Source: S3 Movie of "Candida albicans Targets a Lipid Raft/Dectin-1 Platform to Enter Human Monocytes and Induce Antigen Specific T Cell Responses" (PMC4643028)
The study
The authors ask whether cholesterol-rich membrane microdomains (lipid rafts) and the β-glucan receptor Dectin-1 play a part in how human blood monocytes deal with the fungus Candida albicans, using drugs that interfere with membrane cholesterol.

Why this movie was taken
It is the Amphotericin B condition (DAmb, 5 µg/ml, a cholesterol-binding antifungal), to compare with untreated and methyl-β-cyclodextrin-treated cells. Live CD14+ monocytes from healthy donors were stained, treated with the drug, mixed with fungus on ice (3 fungi per monocyte), then warmed and plated. Green: heat-killed, FITC-labelled C. albicans. Red: Dectin-1 (antibody, Cy3). Magenta: cholera toxin B subunit (Alexa 647), which binds the raft marker GM-1. Grey: DIC, showing cell shape. Single panel, all channels merged, one confocal slice. Methods give 1 frame per minute for 2 h, starting 10-20 min after plating; no clock is printed. The scale bar length is not stated for the movie.

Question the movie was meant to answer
In drug-treated monocytes, how are the Dectin-1 and raft signals distributed over time, and what happens between monocytes and fungal cells?

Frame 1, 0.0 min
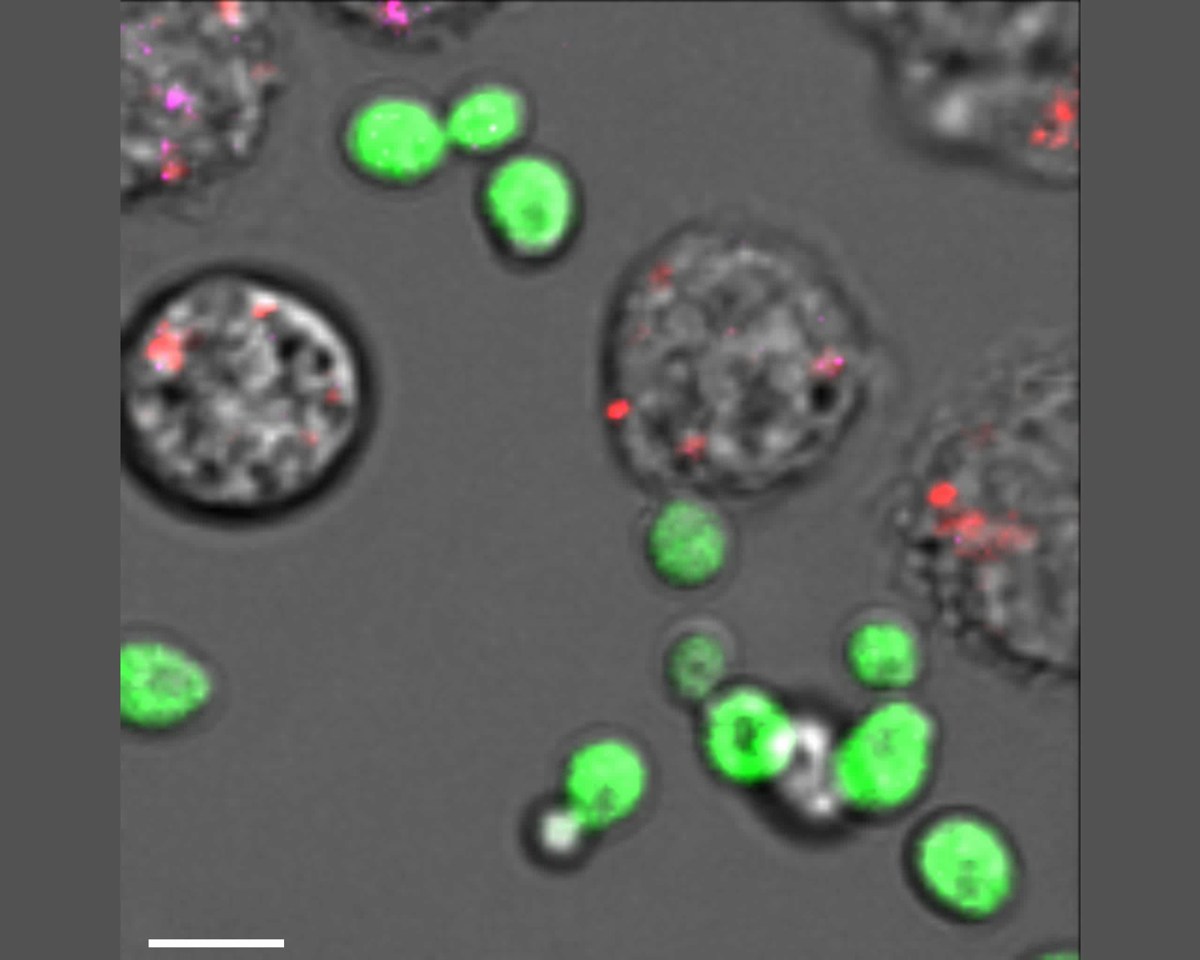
Human blood monocytes are meeting killed Candida yeast here. Normally, Dectin-1 on the monocyte surface binds β-glucan in the fungal wall, which heat killing tends to expose. Receptors then cluster beneath the particle and signal through their cytoplasmic tails, and actin drives the membrane around it to form a phagocytic cup. Cholesterol-rich domains carrying GM-1 are thought to help gather the receptors. Amphotericin B binds sterols, so the experiment asks whether disturbing membrane cholesterol alters this receptor and raft arrangement, and with it the capture of yeast.

After 10-20 min on the plate, uptake is not evident in this slice: the FITC-labelled yeasts, some in budding pairs or clumps, lie outside the monocytes. The central monocyte abuts one yeast, but Dectin-1 has not gathered at that contact and no cup surrounds it. Instead, Dectin-1 sits in scattered patches, at the edge and apparently inside the cell outlines, where antibody-bound receptor may already have been internalised. Cholera toxin marks only sparse spots, a few overlapping Dectin-1. Several monocytes have ruffled or irregular margins, suggesting attachment and spreading, while one stays smooth and round, perhaps poorly attached or drug-stressed. A single slice could miss contacts above or below it.

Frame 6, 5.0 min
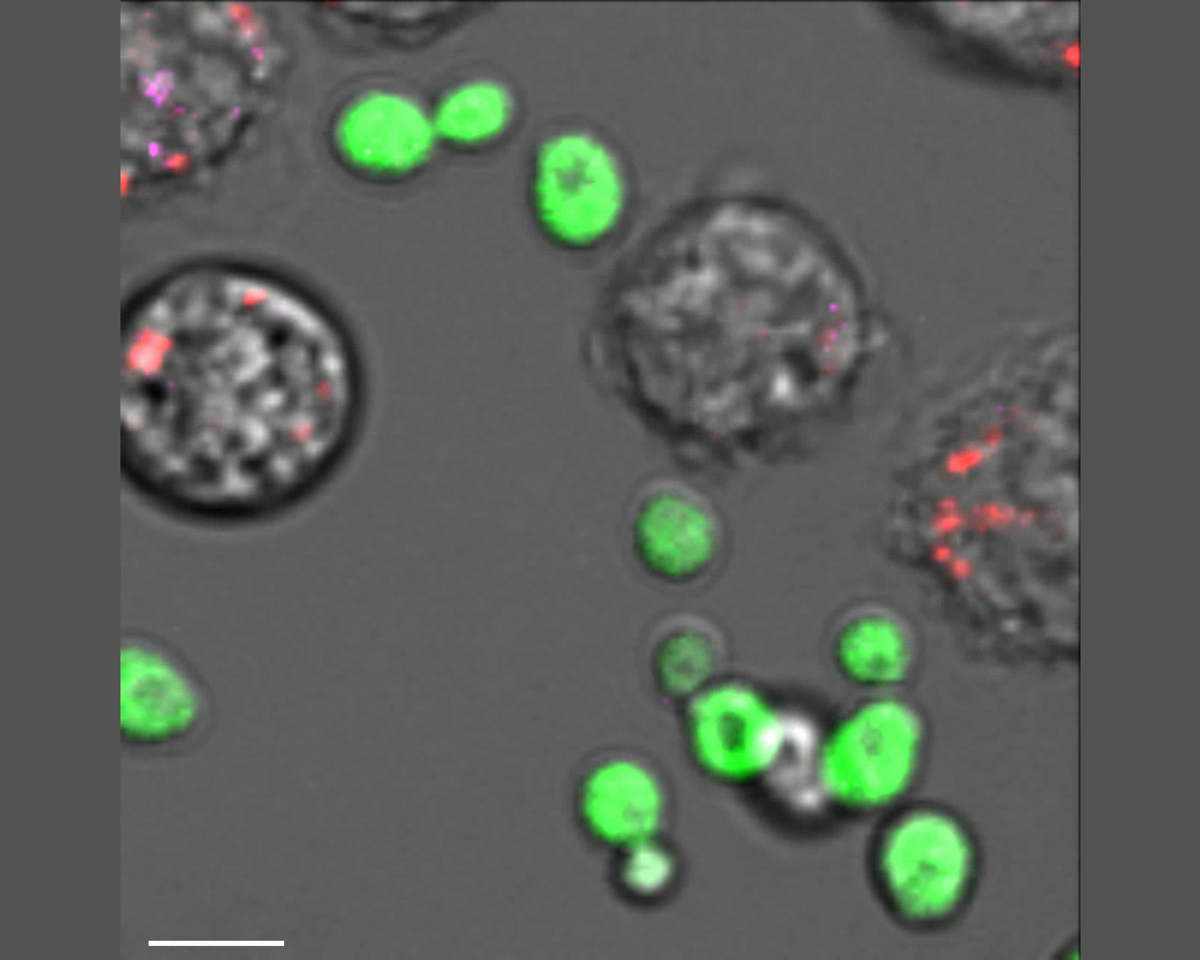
The central monocyte is actively probing its surroundings, but it has not captured a yeast. Its margin ruffles, spreads a thin curved veil by 3 min, sends out a slender straight projection at 4 min, and has withdrawn it by 5 min. Turnover this fast fits actin assembly and retraction, so amphotericin B has not stopped this cell's membrane motility. The yeast it abutted at the start is now separated by a clear gap, so that contact was not a firm attachment. A killed yeast has drifted close to the monocyte's upper side, and a budding pair has tumbled, both probably by Brownian motion or fluid flow.

Dectin-1 patches in this cell shift and fade until only weak spots remain, some beside cholera toxin at the edge away from the nearest yeasts. They may have left the slice rather than been lost. In the neighbouring ruffled monocyte, Dectin-1 rearranges into several patches without yeast contact. The smooth, round cell barely changes.

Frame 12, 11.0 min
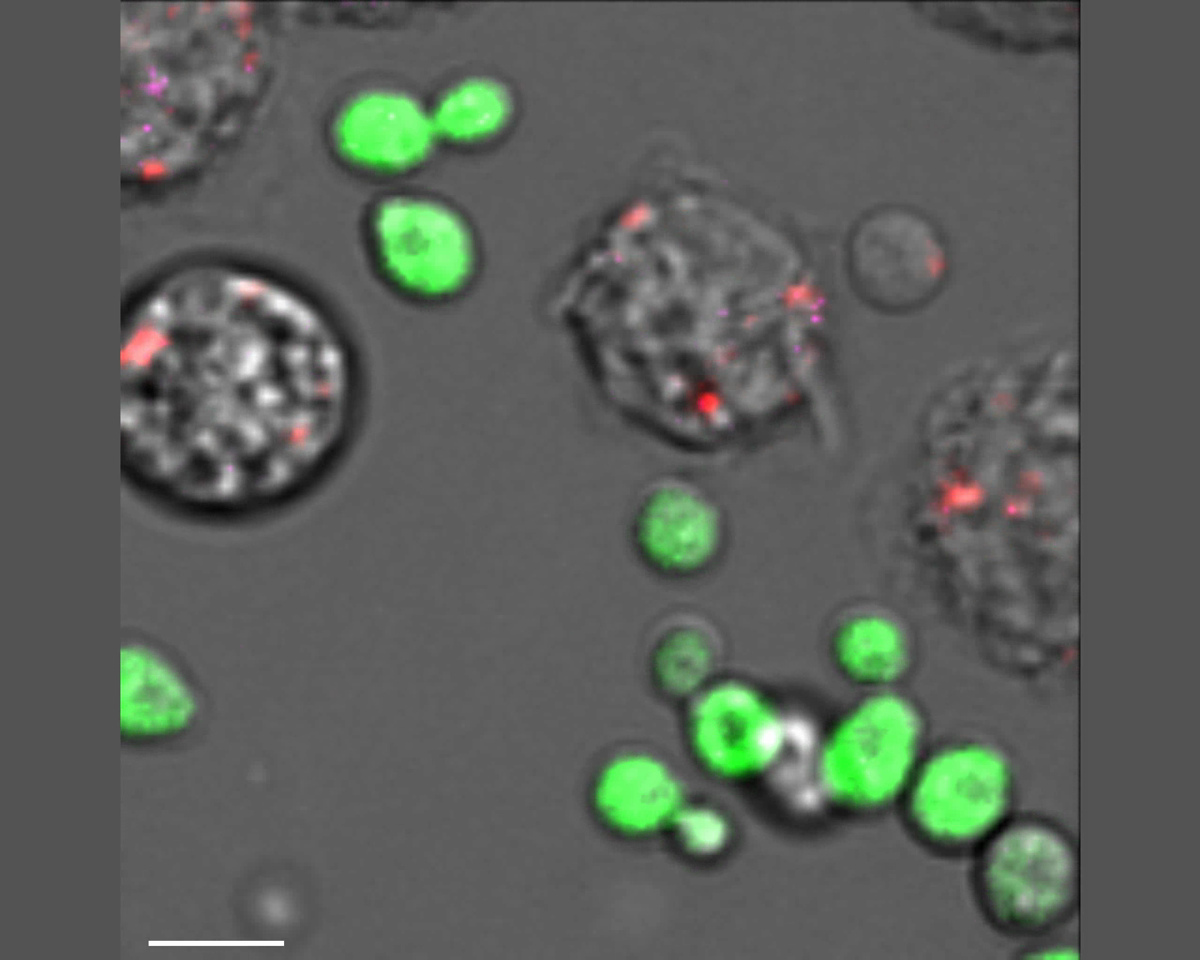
The central monocyte keeps remodelling its membrane without catching a yeast. It raises a broad veil at 7 min, extends a pointed projection from the side facing the nearby yeast at 8 min, withdraws it by 9 min, and has a thin process on the opposite side at 10-11 min. These are probably short-lived actin protrusions that find nothing to hold. The nearby yeast drifts away toward the budding pair, while the yeast below stays put across a narrow gap.

Dectin-1 was not lost from this cell: patches return from 7 min, and by 11 min three stand out, one beside cholera toxin spots. The lower patch lies on the side of the closest yeast, but without contact this is not evidence of recognition. Patches may be moving through the slice or within the cell. In the ruffled neighbour, several Dectin-1 patches give way to fewer, with one dominant, perhaps by merging or trafficking.

A small, FITC-negative sphere with a Dectin-1 spot drifts in, possibly a shed membrane bleb. The smooth, round cell remains static.

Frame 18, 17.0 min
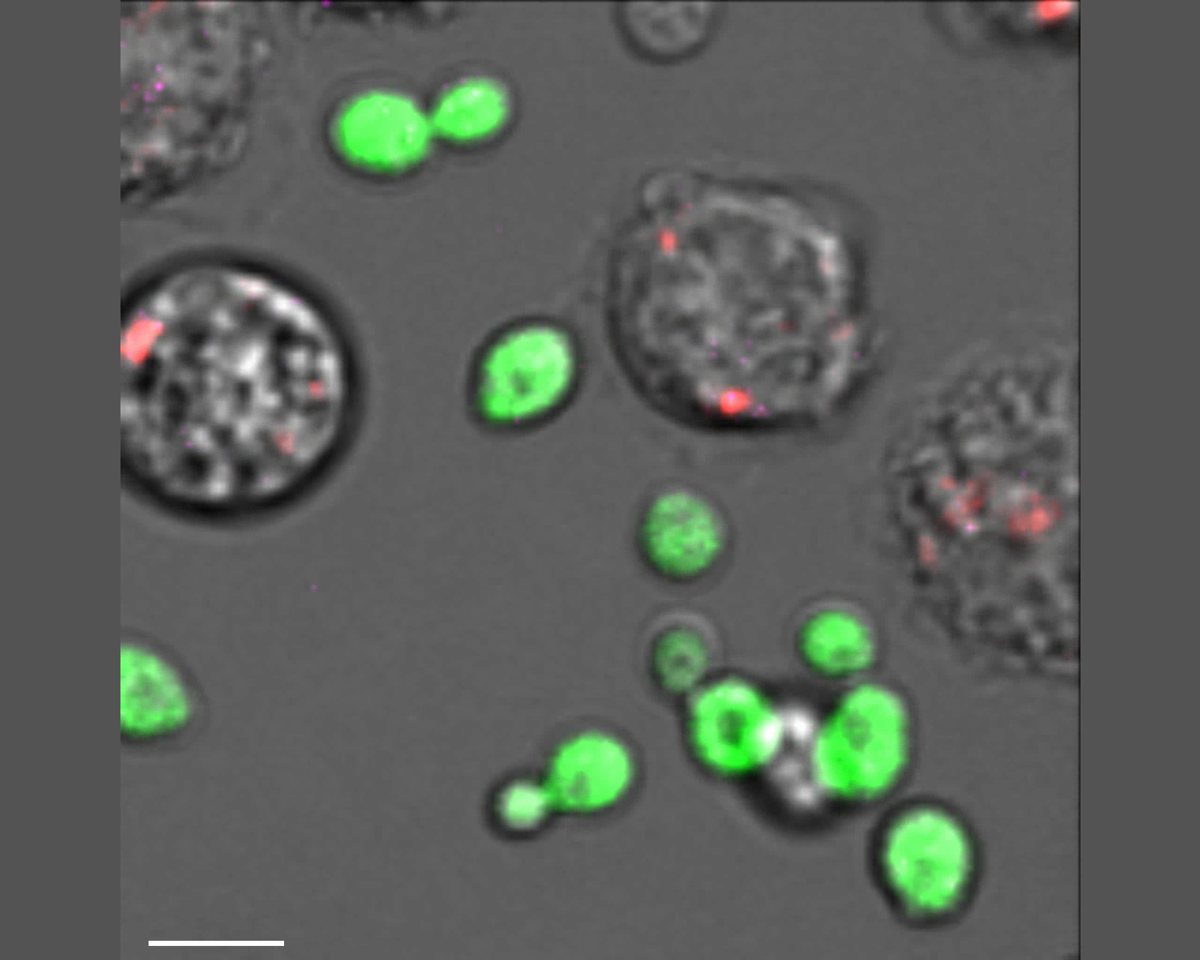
The central monocyte now meets a yeast but does not hold it. The loose yeast first brushes the smooth, round cell at 12 min and leaves. At 14 min the central monocyte extends a tapered process whose tip almost reaches it, then pulls back by 15 min. At 16 min the yeast lies against the monocyte's flank, yet by 17 min a gap has reopened. No cup forms and Dectin-1 does not gather at the contact, so probably too few receptors engaged the wall to anchor it. Amphotericin B may contribute, but one brief touch without the control cannot show that.

The monocyte's most persistent Dectin-1 patch stays at its lower edge, with cholera toxin spots beside it by 16-17 min. It faces the still-separate lower yeast, and was there before the flank contact, so it is not a response to it.

In the ruffled neighbour, Dectin-1 breaks into small spots and regroups, so its earlier dominant patch was not a lasting merger; movement through the slice may contribute.

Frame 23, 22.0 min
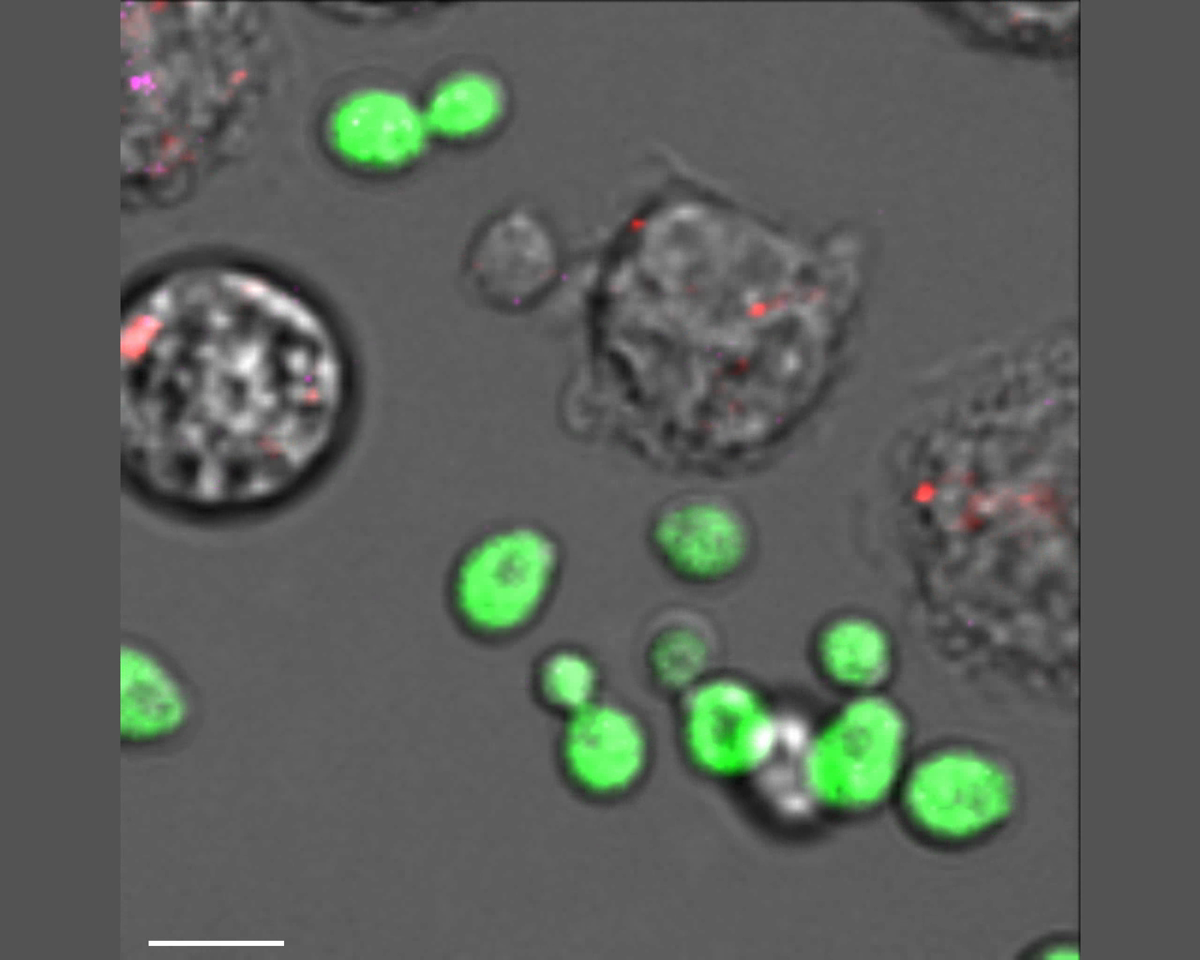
The central monocyte reaches the lower yeast with a process, or nearly does, but does not capture it. After ruffling vigorously at 18 min, it sends a short process toward this yeast at 19-20 min, with its Dectin-1 patch beside the process base. The patch was there beforehand, so it was probably not recruited by touch. By 21 min the process is gone and the yeast has turned slightly, perhaps nudged, leaving a gap without a cup. The loose yeast also passes the monocyte's lower flank at 20-21 min and drifts off.

As the process disappears, the Dectin-1 patch leaves the lower edge, and spots lie within the cell outline at 21-22 min. This could be internalisation, or surface receptor moving through the slice. The round cell's Dectin-1 stays fixed, so focus drift is an unlikely cause.

The FITC-negative sphere beside the monocyte at 22 min, near a thin strand with a cholera toxin spot, resembles the earlier one, but whether the strand tethers it is unclear.

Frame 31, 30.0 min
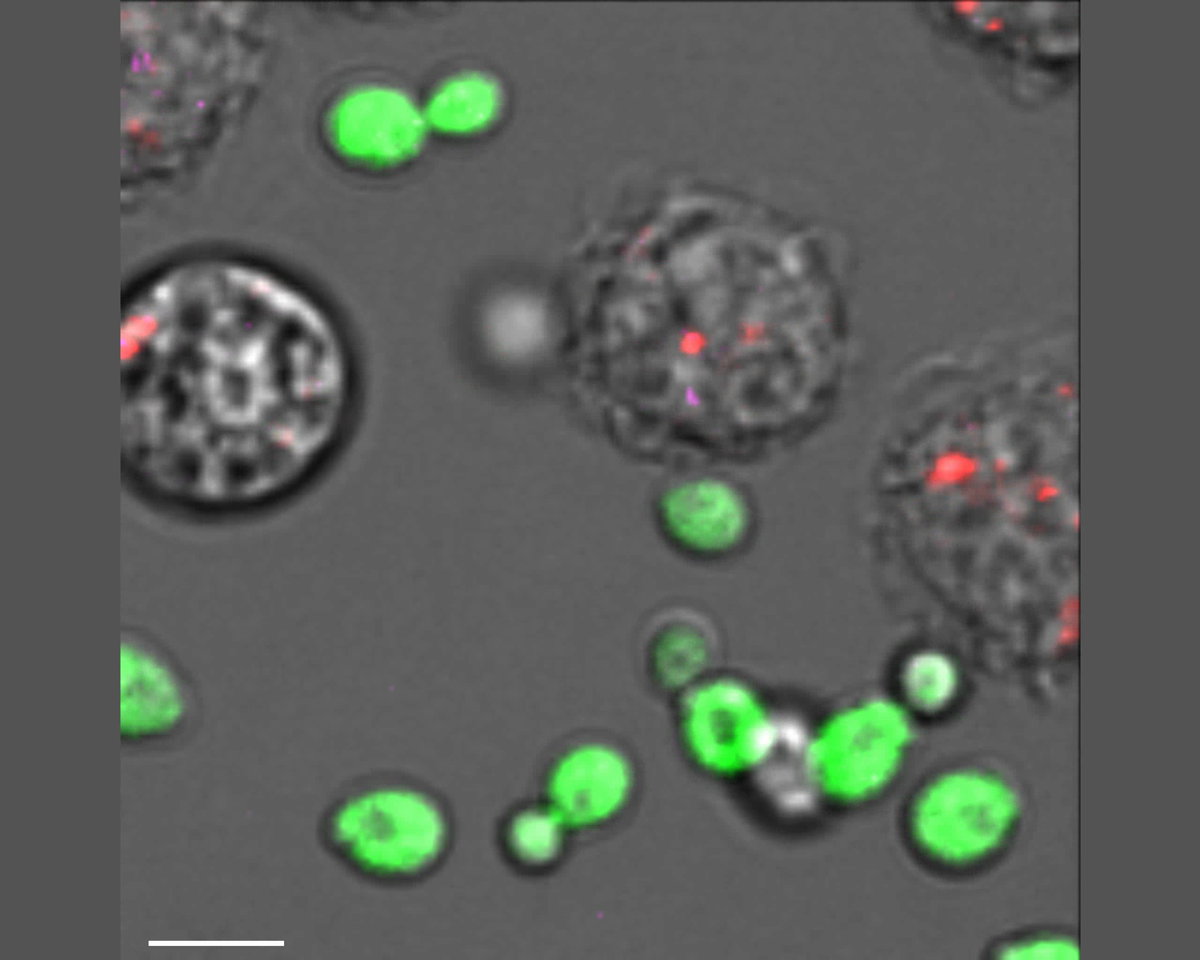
The central monocyte makes its most sustained contact yet with the lower yeast, and for the first time the yeast seems to be pulled. The lower side of the cell tapers onto the yeast at 24 min and stays at or beside it until about 29 min. The yeast, which had kept to one spot for the first 20 min, shifts sideways by about half its own width at 26 min, then by 29 min moves back and toward the cell body as the process shortens. A weak adhesion drawn in by actin retraction would do this, although a passive drift of the yeast is possible. By 30 min a thin gap is visible and no cup has formed.

A Dectin-1 spot appears near the process base at 26-27 min, but not on the yeast surface, and is gone from that edge by 29 min. At 30 min spots lie within the outline, one near cholera toxin; whether they are the same receptors is unknown.

The FITC-negative sphere wanders widely, its Dectin-1 spot changing sides, so a short tether is unlikely. A loose group of Dectin-1 spots at 27 min also suggests shed membrane. The neighbour's Dectin-1 regroups into a large patch without yeast contact.

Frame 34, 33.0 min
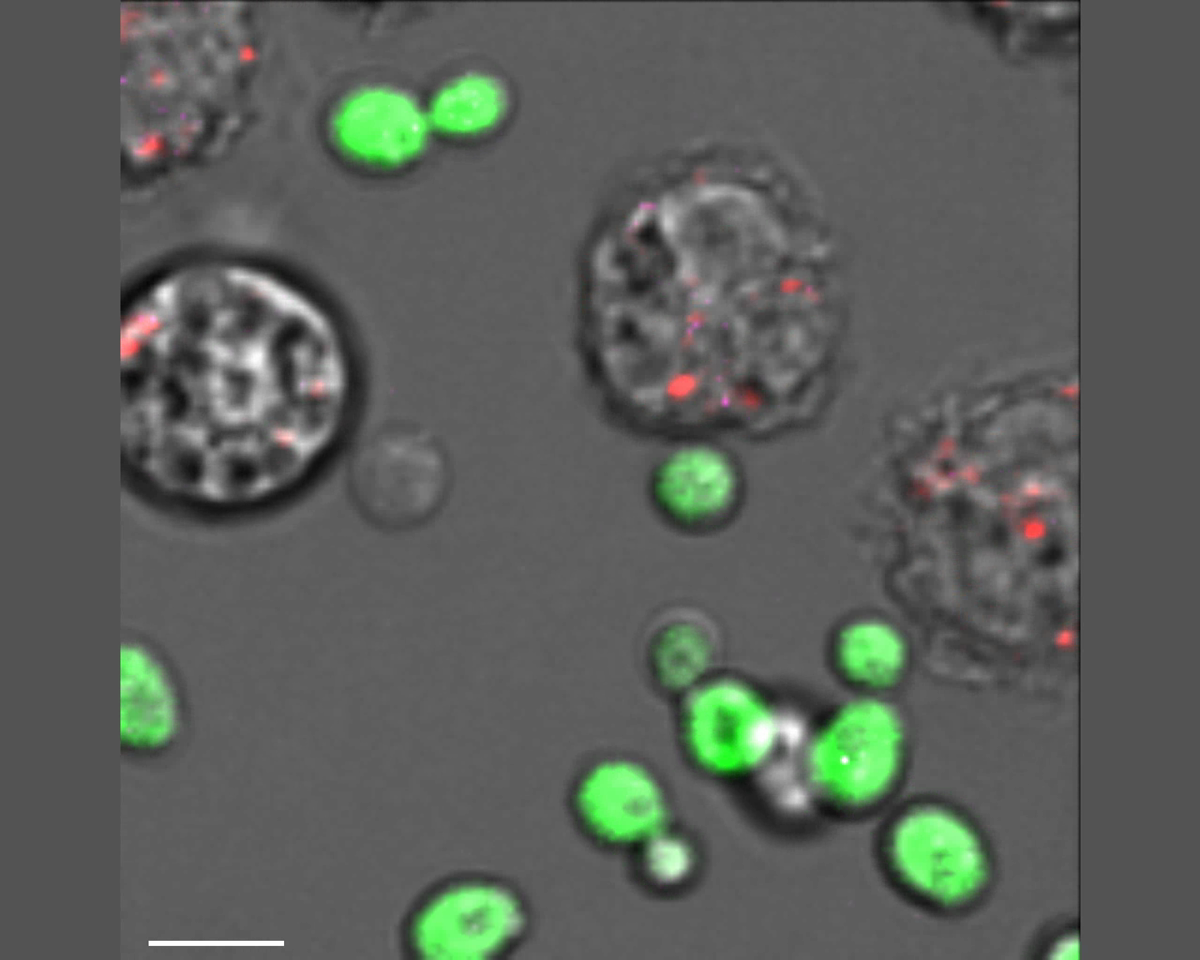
The central monocyte and the lower yeast stay close while both move, which strengthens the case for a weak attachment. The yeast closes the gap by 31 min and shifts along the monocyte's lower margin, first one way and then back by 33 min, turning as it goes. It also follows as the cell body draws slightly away, so a thin tether or rolling adhesion is likelier than drift alone. Still, no cup rises around it, and the monocyte's margin there looks smooth, with ruffles mainly on the far side by 33 min.

The bright Dectin-1 patch lies nearer this margin from 31 min and stays there, joined by a second patch and cholera toxin spots at 33 min. They remain inside the outline rather than at the contact, so this may be trafficking toward the yeast or coincidence.

The neighbour's large Dectin-1 patch breaks into small spots by 31 min, another transient grouping. The FITC-negative sphere drifts to the round cell, which is otherwise unchanged.

